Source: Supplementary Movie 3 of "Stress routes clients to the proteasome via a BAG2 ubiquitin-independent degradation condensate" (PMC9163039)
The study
The authors express fluorescently tagged BAG2 in cultured human SH-SY5Y neuroblastoma cells, expose the cells to different stressors, and use live imaging and staining to ask how BAG2 is distributed in the cell and how this relates to known membraneless organelles such as stress granules.

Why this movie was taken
It belongs to the comparison of BAG2 with stress granules. Cells stably expressing clover-BAG2 are exposed to sodium arsenite (NaAsO2, 500 µM), an oxidative stressor and known inducer of stress granules. Green is clover-BAG2, the only channel shown; it reports where BAG2 is, either spread diffusely or concentrated in bright granules that the authors call condensates. There is no stress granule marker. Single panel, live confocal imaging at 37 °C. The printed clock (h:min:s) runs from 0:00:00 to about 1:48:46; whether the first frame comes just before or just after arsenite addition is not stated. Scale bar 10 µm.

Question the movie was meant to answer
Does the distribution of BAG2 change during arsenite exposure, and if so how, when and where in the cell?

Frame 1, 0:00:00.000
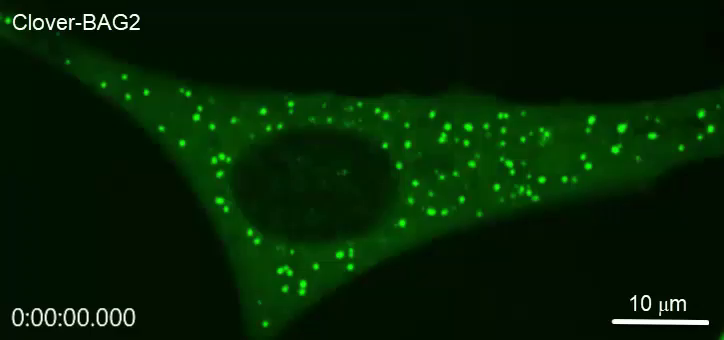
BAG2 is a co-chaperone: in other work it binds the Hsp70 family, promotes nucleotide exchange and so client release, and restrains the ubiquitin ligase CHIP, which steers clients such as tau away from ubiquitination. Here one spread neuroblastoma cell, tapering into several processes, shows where its clover-tagged BAG2 resides. Arsenite attacks protein thiols and disturbs folding. In many cells it also triggers eIF2α phosphorylation, stalling translation so that released mRNA and RNA-binding proteins assemble into stress granules. The movie asks whether BAG2 redistributes under that stress.

At clock zero, BAG2 already occupies two cytoplasmic pools: a dim, diffuse one and roughly a hundred compact, rounded granules, mostly under 1 µm across. The granules surround the nucleus, crowd the cytoplasm on one side of it and extend into the processes, while the nucleus holds little BAG2 beyond a few faint specks. Condensates therefore do not need a long arsenite exposure to exist. They may be constitutive, encouraged by expression of the tagged protein, or formed very early if arsenite was already present; this frame cannot separate these. Nor can it show whether they are liquid, membrane-free or related to stress granules. Some paired granules could be touching, fusing or merely overlapping.

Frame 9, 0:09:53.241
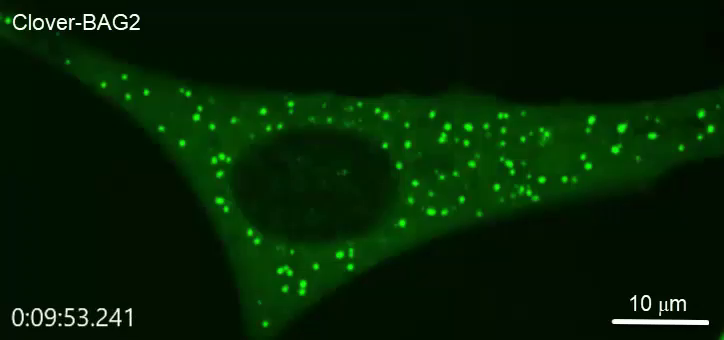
The cell shows no detectable redistribution of BAG2 over these ten minutes. The same granules remain at the same sites around the nucleus and in the processes, the diffuse cytoplasmic pool stays equally dim, and the nucleus stays poor in BAG2. No granule visibly forms, dissolves or fuses, and the close pairs remain separate, which gives no support to ongoing coalescence.

The stillness is itself odd. Freely diffusing submicron bodies in living cytoplasm would be expected to jostle noticeably in this time, yet even the faint nuclear specks and the cell margin hold their places. Tethering to cytoskeleton or organelles, or a crowded cytoplasm, could restrain the granules. However, such near-identity may mean the movie is repeating one image while its clock advances, so I would not infer immobility or solidity from it.

If the images are genuine successive samples, arsenite has not yet altered the BAG2 pools, or was only just added. In other cells, arsenite-induced stress granules typically take tens of minutes to become prominent, so an early lull would not exclude a later response.

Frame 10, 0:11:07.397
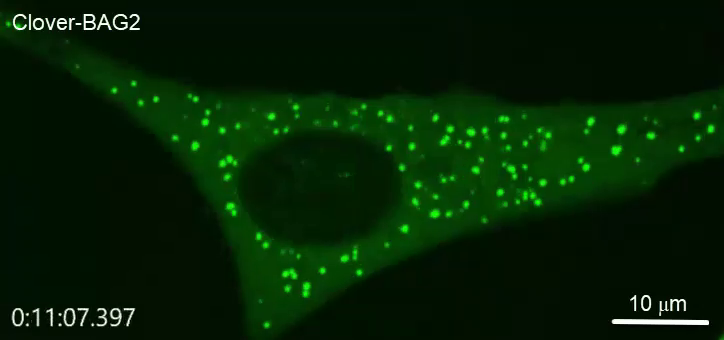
The cell body deforms and its existing BAG2 granules travel with it; the BAG2 pools themselves do not visibly change. The narrow process shifts about 1 µm toward the nucleus and the nucleus by only 0.3 µm. The granule-rich cytoplasm beyond it moves about 0.4 to 0.6 µm, mostly sideways, as the lower margin there spreads outward by roughly 0.7 µm; the distal part of that process hardly moves. That gradient argues against simple stage drift. Actomyosin tension or loosened adhesion could pull the narrow process in while another edge spreads, but a disturbance from adding arsenite is also possible. If the previous image was a repeat, all of this may have built up over eleven minutes.

Most neighbouring granules keep their arrangement, as expected if the surrounding cytoplasm or its cytoskeleton holds them. A few spacings do change: a pair in the broad process just beside the nucleus closes from about 1.5 to 0.8 µm, and a granule below the nucleus moves away from its neighbour. The granules therefore are not rigidly locked together. I see no completed fusion, dissolution or wave of new condensates, so no arsenite response of BAG2 is evident yet.

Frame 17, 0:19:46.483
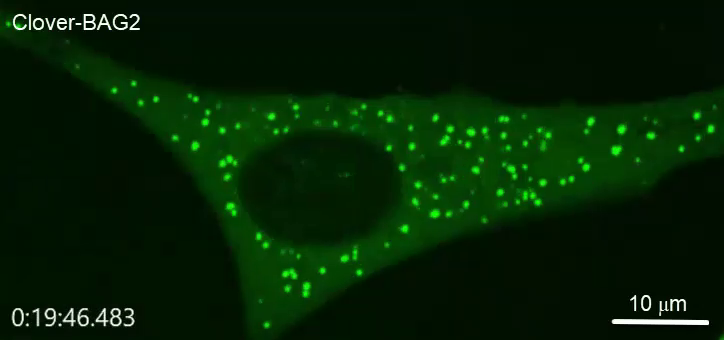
The cell shows no BAG2 response over these nearly nine minutes. Every granule I can match keeps its place around the nucleus and in the processes, the diffuse cytoplasmic pool is no dimmer or brighter, and the nucleus stays poor in BAG2. Even the faint nuclear specks and small irregularities of the cell margin are unchanged. A living cell that had just deformed by about a micrometre would hardly hold this still, so this is probably again one image displayed under an advancing clock, and it says little about granule mobility or arsenite's effect.

It also supports reading the earlier deformation as movement accumulated over up to eleven minutes, in which case slow cell remodelling is as plausible as a sudden contraction or a disturbance from adding arsenite. The pair that had drawn closer beside the nucleus is still two granules. The next genuinely new image will be the real test of whether BAG2 redistributes.

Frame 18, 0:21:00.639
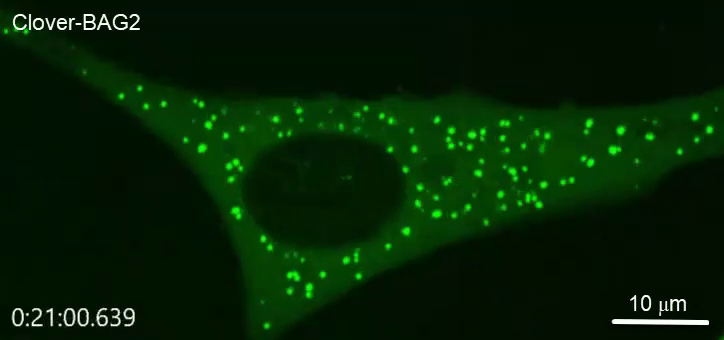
The cell keeps drawing in its cytoplasm, while BAG2 stays in its existing pools. Granules in the narrow process and beside the nucleus move about 0.5 to 1 µm toward the cell centre, the nucleus follows by less, and granules in the opposite process edge slightly the other way. This convergence points to internal deformation, not stage drift. Because it continues the earlier movement, slow remodelling under actomyosin tension or weakening adhesion is now likelier than a one-off jolt from adding arsenite. If the previous image was a repeat, this change may have accumulated over roughly ten minutes.

Most granules keep their neighbours, so the cytoplasm probably carries them. The exception is the converging pair in the broad process beside the nucleus: its members are now only about 0.4 µm apart and overlap, though two peaks remain. They may be touching, or crossing at different depths. I can resolve no new condensates or completed fusion, and the diffuse pool looks equally bright. By 21 minutes, arsenite has produced no visible BAG2 redistribution, although the uncertain addition time still matters.

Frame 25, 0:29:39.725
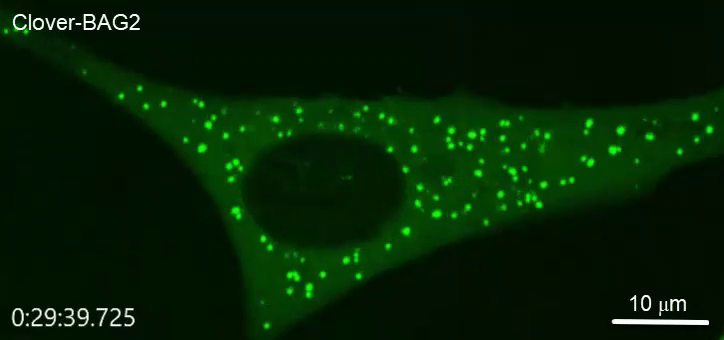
The cell again shows no change in BAG2 over these nearly nine minutes. Every granule I can match keeps its place, the diffuse cytoplasmic pool is equally bright, and the nucleus stays BAG2-poor, with even its faint specks unmoved. The inward drift of the cytoplasm has also apparently stopped dead, which is implausible for a living cell, so this is probably the 21-minute image held under a running clock.

Visible changes have now come only near 11 and 21 minutes, which suggests that new views of the cell arrive about every ten minutes. At that spacing, small droplets could meet, fuse and round up unseen, so the lack of observed fusion says little about whether BAG2 condensates are liquid. Slow net changes in granule number or size would still show. None had appeared by 21 minutes, and the apparent stability since then cannot be counted as resistance to arsenite.

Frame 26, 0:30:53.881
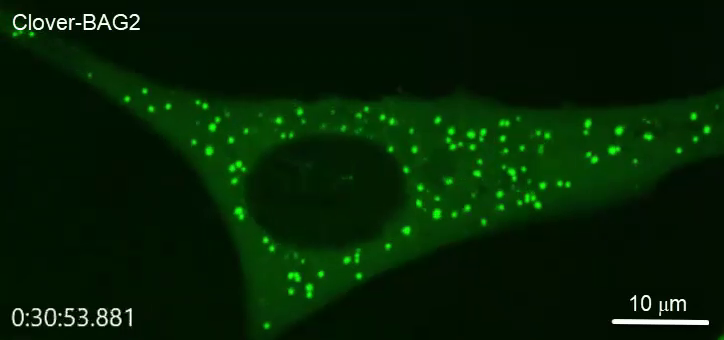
The cell again pulls cytoplasm inward from its narrow process, and the BAG2 granules ride along without changing their overall distribution. Granules in that process and beside the nucleus move only about 0.3 to 0.5 µm toward the cell centre, while the opposite process edges slightly the other way. A third step near 31 minutes fits genuine images arriving about every ten minutes, so the movement probably reflects slow, sustained remodelling by actomyosin tension or weakening adhesion.

The pair that had been converging in the broad process beside the nucleus is now a single rounded body holding about four-fifths of the pair's earlier signal. That is best explained by fusion, as fluid condensates would do on meeting, although one granule lying over the other would look similar. The large and small granules touching on the far side of the nucleus, by contrast, keep two lobes. These may be more viscous, kept apart by their surfaces, or overlapping in depth. A few faint specks fade, which focus could explain. Half an hour in, BAG2 shows no clear redistribution.

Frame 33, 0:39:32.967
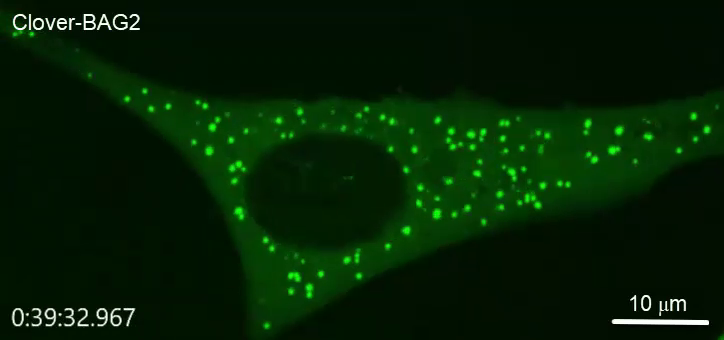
The cell shows no new BAG2 behaviour up to 39.5 minutes. Its granules, diffuse cytoplasmic pool and BAG2-poor nucleus remain as they were at 31 minutes, and the steady inward pull of the cytoplasm has again apparently stopped. This third long standstill fits the ten-minute pattern, so it is probably the 31-minute image still on display, and it is not evidence that the granules are immobile or the cytoplasm has stiffened.

The last independent view of BAG2 is therefore probably from about 31 minutes. In many other cells, 500 µM arsenite produces stress granules within about 30 minutes. If it was added near clock zero, such granules could already be present here without visibly recruiting BAG2 from its existing pools. With no stress granule marker and an uncertain addition time, that remains a guess; the response could equally be late, or weak in this cell.

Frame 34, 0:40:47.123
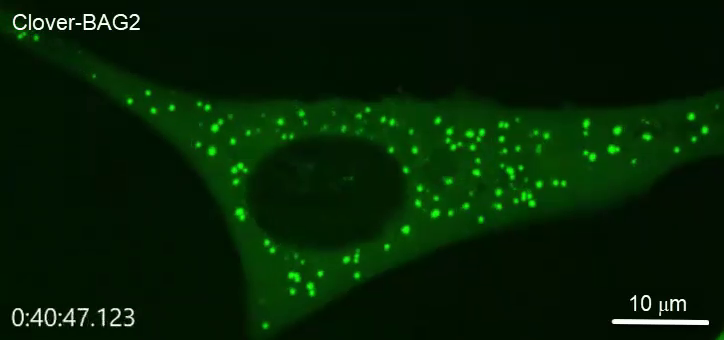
The cell now shortens from both ends, carrying its BAG2 granules inward without redistributing them. Granules in the narrow process move about 0.3 to 0.6 µm toward the nucleus. Those in the lower part of the broad process come the other way by up to about 0.6 µm, farther than their neighbours nearer the nucleus, which barely shift. This opposed movement rules out simple stage drift and suggests whole-cell contraction or weakening adhesion, possibly an arsenite effect, though untreated cells remodel too. It also fits a new image about every ten minutes.

The body formed where two granules met beside the nucleus stays single, so that apparent fusion has not reversed. Within the tight clusters of the broad process, though, granules travel as groups and stay distinct over several successive images. If BAG2 condensates can coalesce, these contacts must be slower, tethered or surface-stabilised, or may merely overlap in depth. Granule number, size and the diffuse pool look unchanged, so at 41 minutes BAG2 still shows no visible assembly or dissolution response.

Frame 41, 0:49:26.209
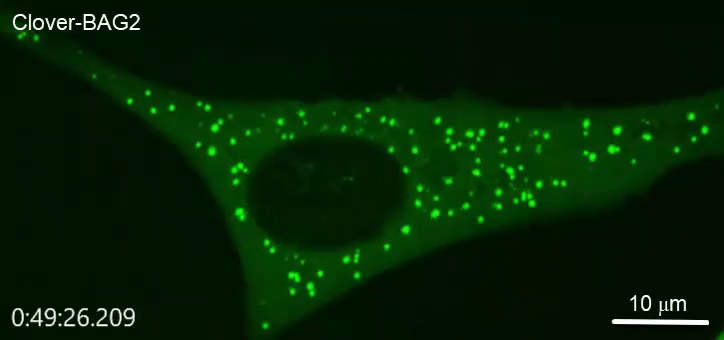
The cell shows no change in BAG2 between 41 and 49 minutes: its granules, diffuse cytoplasmic pool and BAG2-poor nucleus all match, down to the doublets and the faint nuclear specks. Contraction from both ends has apparently halted too. This fourth complete standstill after a step is probably the 41-minute image still on display, so it does not show that the cell has stopped contracting or that the granules are fixed in place.

BAG2's behaviour has therefore probably been sampled only about five times, most recently near 41 minutes. Those views argue against a large, lasting gain or loss of condensates by then, but a brief response between samples could have been missed. How arsenite affects BAG2 after 41 minutes remains open until the cell is seen afresh.

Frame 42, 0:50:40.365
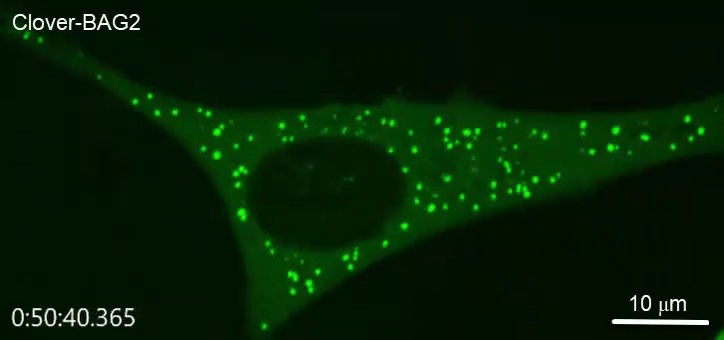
The cell retracts the underside of its broad process, and for the first time a local set of BAG2 granules there loses signal. The lower margin pulls in by roughly 2 µm and nearby granules move inward by up to about 1.3 µm, while those in the narrow process shift about 0.6 µm toward the nucleus. This is the largest contraction step so far. It again arrives on the ten-minute rhythm, so it may have built up since 41 minutes.

About half a dozen granules in the broad process, including one previously bright, are now faint spots at their old places among neighbours that stay bright. Bleaching should affect all granules alike. Contraction thickening or tilting the process probably moved these out of the confocal plane; partial dissolution is possible, but the diffuse pool has not clearly brightened. The tight doublets and clusters persist unmerged, even under compression. With most granules intact, I would not yet call this an arsenite response of BAG2; recovery or continued loss at the next new view would help decide.

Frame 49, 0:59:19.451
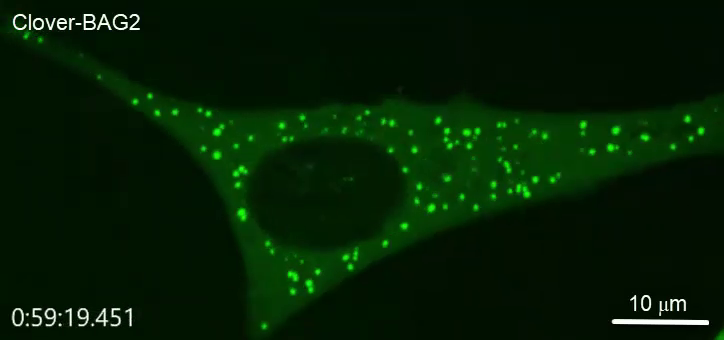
The cell shows no further BAG2 change between 51 and 59 minutes. Its granules, diffuse cytoplasmic pool and BAG2-poor nucleus all match, and the margin of the broad process, which had just pulled in by about 2 µm, has not moved at all. So abrupt a halt after the largest contraction step is again probably the 51-minute image held under the clock.

The granules that had faded in the broad process are still faint, but this is not independent evidence of lasting loss, so dissolution and movement out of the confocal plane remain equally open. What stands is the 51-minute view itself, in which most BAG2 remained in its original granules with no clear gain in the diffuse pool. If arsenite was added near clock zero, that is later than stress granules usually appear in other cells, so BAG2 would show no obvious recruitment to them here; without a marker, this remains a guess.

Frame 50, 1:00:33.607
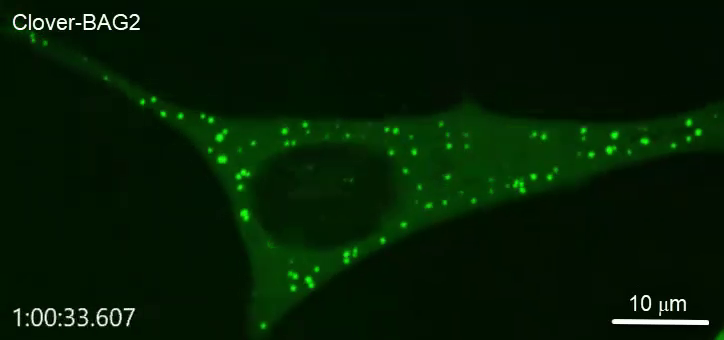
The cell now loses BAG2 signal from many granules at once in the broad process, far more than at 51 minutes. Bright granules there fall from about 36 to 22, and several survivors, including a previously bright one in the upper cluster, dim in place. A few above and below the nucleus also fade, while granules in the narrow process and distal broad process stay bright, which argues against bleaching.

The loss comes with the cell's strongest contraction yet: its footprint shrinks by about 17%, the narrow process thins, the upper margin pulls in by 1 to 2 µm around a pointed protrusion, and the nuclear outline becomes smaller and blurs toward the emptying side. Contraction may therefore have thickened this region and lifted granules from the confocal plane. Yet no comparable set comes into view, and neighbours vanish without merging, which also suits dissolution or disassembly. The diffuse pool does not brighten, so nothing here shows BAG2 being released into it; degradation, or spread through a thicker volume, could hide release. This is the first plausible arsenite response.

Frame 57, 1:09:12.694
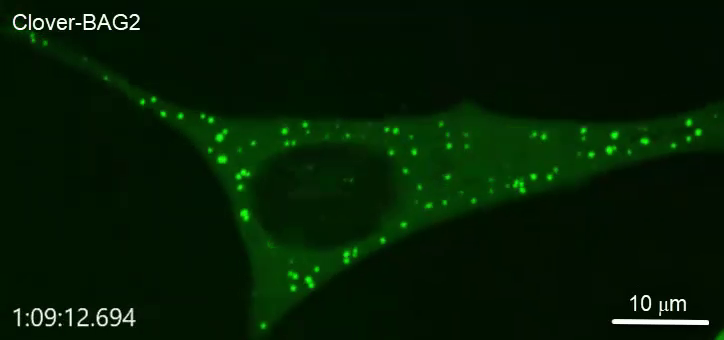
The cell shows no further BAG2 change between about 61 and 69 minutes. Every surviving granule, dimmed spot and faint nuclear speck keeps its place and brightness, and the pointed protrusion and softened nuclear outline are unaltered. Such a sudden stop, just after the largest loss of granule signal so far, is again probably the 61-minute image held under the clock, so it does not show that the loss has ended or that the remaining granules resist arsenite.

The loss itself may have been spread over the roughly ten minutes before that image, so its speed is unknown. Dissolution and movement out of the confocal plane both remain possible. If granules are dissolving, the next genuinely new view should show fewer of them in regions that have not changed shape, with a brighter diffuse pool unless BAG2 is being degraded. If contraction has merely moved them out of focus, some should return or others should come into view.

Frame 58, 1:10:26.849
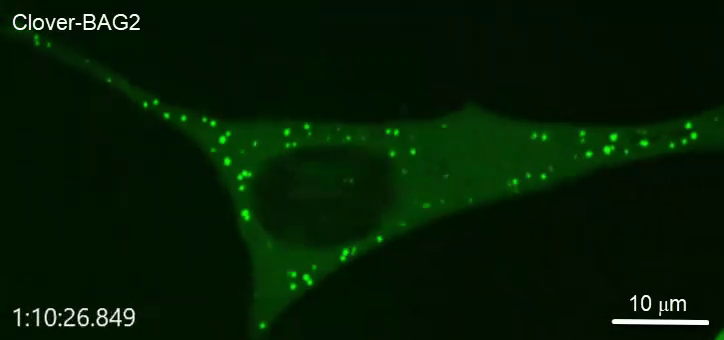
The cell keeps losing BAG2 granule signal from the broad process beside the nucleus. Bright granules there fall from about 22 to 8, dimming in place or disappearing, and a tight cluster near the lower margin is left with one bright member and faint remnants. Granules in the narrow process, below the nucleus and in the distal broad process mostly stay bright, moving only slightly as the cell contracts a little further.

The test I set gives a mixed answer. Loss continues although the margins move only about 0.5 µm, nothing has returned, and neighbours fade without moving together or producing larger bodies, so merging does not explain it; this suits dissolution. But the emptied cytoplasm has become no brighter, as released BAG2 should make it unless it is degraded. A dark patch beside the nucleus, probably an organelle that excludes BAG2, is also fading into its surroundings, whereas similar dark patches in the distal process stay distinct. That suggests the imaged plane is leaving this region's interior.

Bath-applied arsenite should reach the whole cell, so such regional loss is puzzling. Local chaperone activity or ATP supply might differ, though thickening cytoplasm lifting granules from the confocal plane is at least as good an explanation.

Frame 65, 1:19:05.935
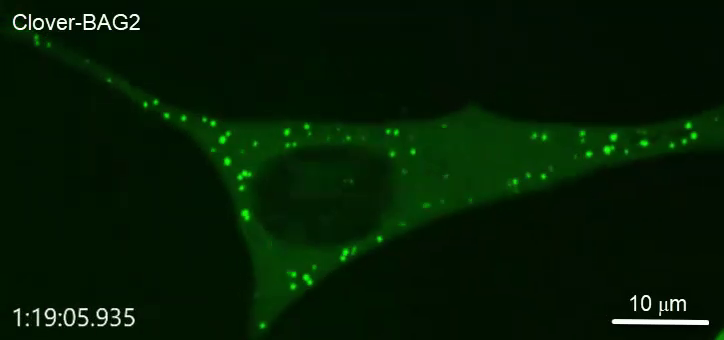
The cell shows no further BAG2 change between about 70 and 79 minutes. The surviving granules, the dim remnants in the broad process, the diffuse pool and the BAG2-poor nucleus all match, and contraction has apparently stopped too. This is probably the 70-minute image still on display, so it is not evidence that the loss of granule signal has ended or that the remaining granules are stable.

The trend therefore still rests on three views, near 51, 61 and 70 minutes, each with fewer bright granules in the broad process and no clear sign of new ones. In other cells, arsenite-induced stress granules usually assemble and persist while the stress lasts. If these BAG2 granules are truly dissolving, they would be behaving in the opposite way, which would suggest a different kind of body. That is a guess without a stress granule marker, and focus remains an alternative.

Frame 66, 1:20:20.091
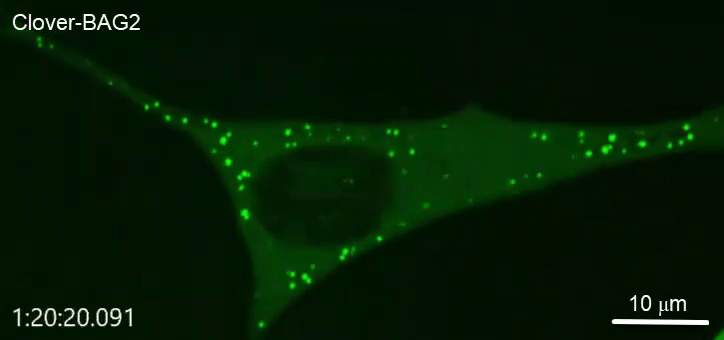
The cell continues to contract weakly, and its loss of BAG2 granule signal slows. Granules in the narrow process and the distal broad process each move about 0.2 to 0.4 µm toward the cell body, which fits another new image on the ten-minute rhythm.

Only about four spots fade, nearly all along the lower margin of the broad process, next to the region already emptied. One becomes a faint remnant, its neighbours dim, and a pair closer to the nucleus is left with one member. Nothing has returned and no new condensates appear, as lasting disassembly would predict. Slower loss alongside slower deformation, with the cell's footprint now almost constant, suits the focus explanation equally well. Few granules remained there to lose, which may also account for part of the slowing.

The distal granules stay bright, and the large one with a small partner remains unmerged. Any arsenite effect on BAG2 is therefore partial and regional, with no measurable gain in the diffuse pool.

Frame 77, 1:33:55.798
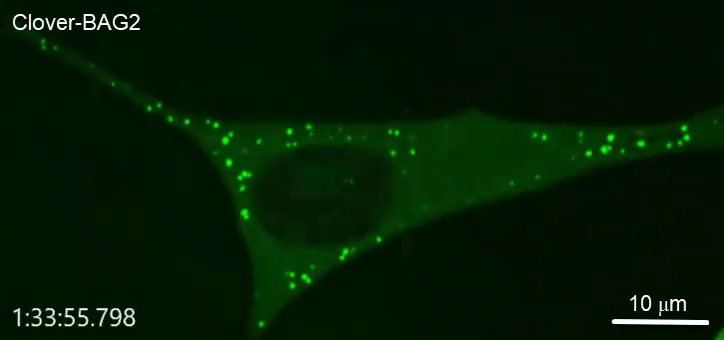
The cell continues to lose BAG2 granule signal slowly, and only around the cytoplasm already emptied. The change appears between about 1:29 and 1:31:30, with stillness on either side, so it is probably one new image on the ten-minute rhythm.

About half a dozen spots along the lower margin of the broad process and beneath its pointed protrusion dim in place or vanish. The outermost pair and another near the distal cluster dim slightly, suggesting that the loss may be creeping outward. Granules in the narrow process and below the nucleus keep their brightness while shifting only 0.2 to 0.4 µm or less.

Fading with so little movement, and without fusion or return, fits gradual disassembly. A slow tilt or thickening would also spread from one region to its neighbours, though, so focus is not excluded. The diffuse BAG2 pool does not measurably brighten; release from so few small bodies might be undetectable. No new condensates form.

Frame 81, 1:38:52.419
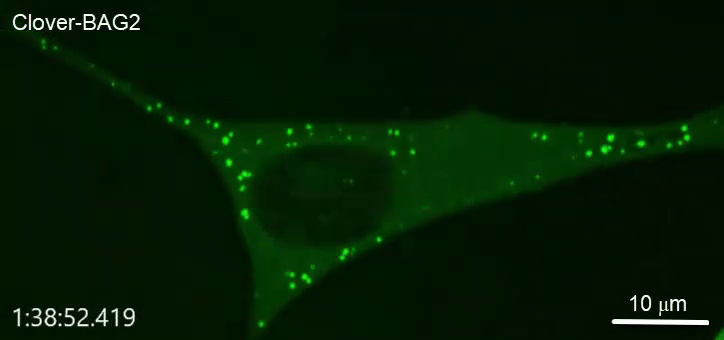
The cell shows no BAG2 change between about 1:34 and 1:39. The surviving granules keep their positions and brightness in the narrow process, below the nucleus and in the distal broad process, and even the dim remnants and faint nuclear specks match. This is probably still the image that appeared near 1:30, so it does not show that granule loss or contraction has ended.

That image still shows a sharp regional contrast, with the broad process beside the nucleus almost free of BAG2 granules while neighbouring cytoplasm keeps many. Its diffuse BAG2 signal is weaker than at the start of the movie, by more than a tenth, as it is in the rest of the cell, so there is no sign that the lost granules filled the local diffuse pool. Bleaching, BAG2 loss or a changed plane could all dim it, and the contrast still cannot separate disassembly from granules lying out of focus. If arsenite was added near the start, BAG2 has formed no visible new condensates through the period when stress granules usually appear in other cells.

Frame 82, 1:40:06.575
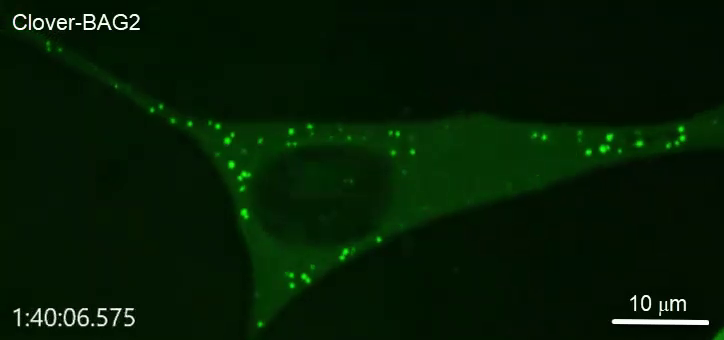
The cell loses most of the last BAG2 signal along the lower margin of the broad process while still drawing in weakly from both ends. Two spots that had dimmed there are now barely detectable remnants, and a faint one beside the distal cluster disappears. This continues fading already under way and fits another new image on the ten-minute rhythm. None of these spots merges with a neighbour, and no new condensates form.

Granules in the narrow process move inward by about 0.4 µm. The distal cluster moves about 0.1 to 0.4 µm toward the cell body, and the pointed protrusion flattens. The large distal granule and its small partner stay bright and unmerged, so the loss has not clearly spread into that cluster.

Stepwise dimming to near-disappearance could be gradual disassembly, perhaps with smaller granules vanishing first, or a slow drift out of the imaged plane. The dark, probably organelle-bearing patch beside the nucleus has now also all but vanished while those in the distal process persist, which keeps focus a strong alternative, although image compression may flatten some of this. The diffuse BAG2 pool shows no gain.

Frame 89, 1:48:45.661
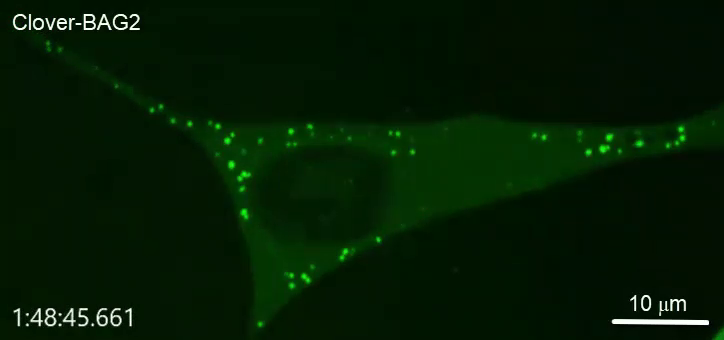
The cell ends the movie with no further resolvable BAG2 change. Every bright granule in the narrow process, around the nucleus and in the distal cluster keeps its place and brightness, and contraction again appears halted, so this is probably the 1:40 image held under the clock. One very faint spot beside the nucleus disappears and the nuclear specks soften, but the surrounding cytoplasm loses its fine texture too, so image compression explains this better than disassembly. Barely visible remnants still mark the lower margin of the broad process.

Over the whole movie, BAG2 forms no visible new condensates. One pair of granules appears to fuse in the first half hour; the later disappearance of granule signal, mainly from the broad process beside the nucleus after about 50 minutes, occurs without fusion or return. Gradual disassembly and contraction moving granules out of focus both remain possible, and the diffuse pool never brightens to show release. With one cell, no untreated control and no stress granule marker, neither arsenite as the cause nor a distinction from stress granules is established here.

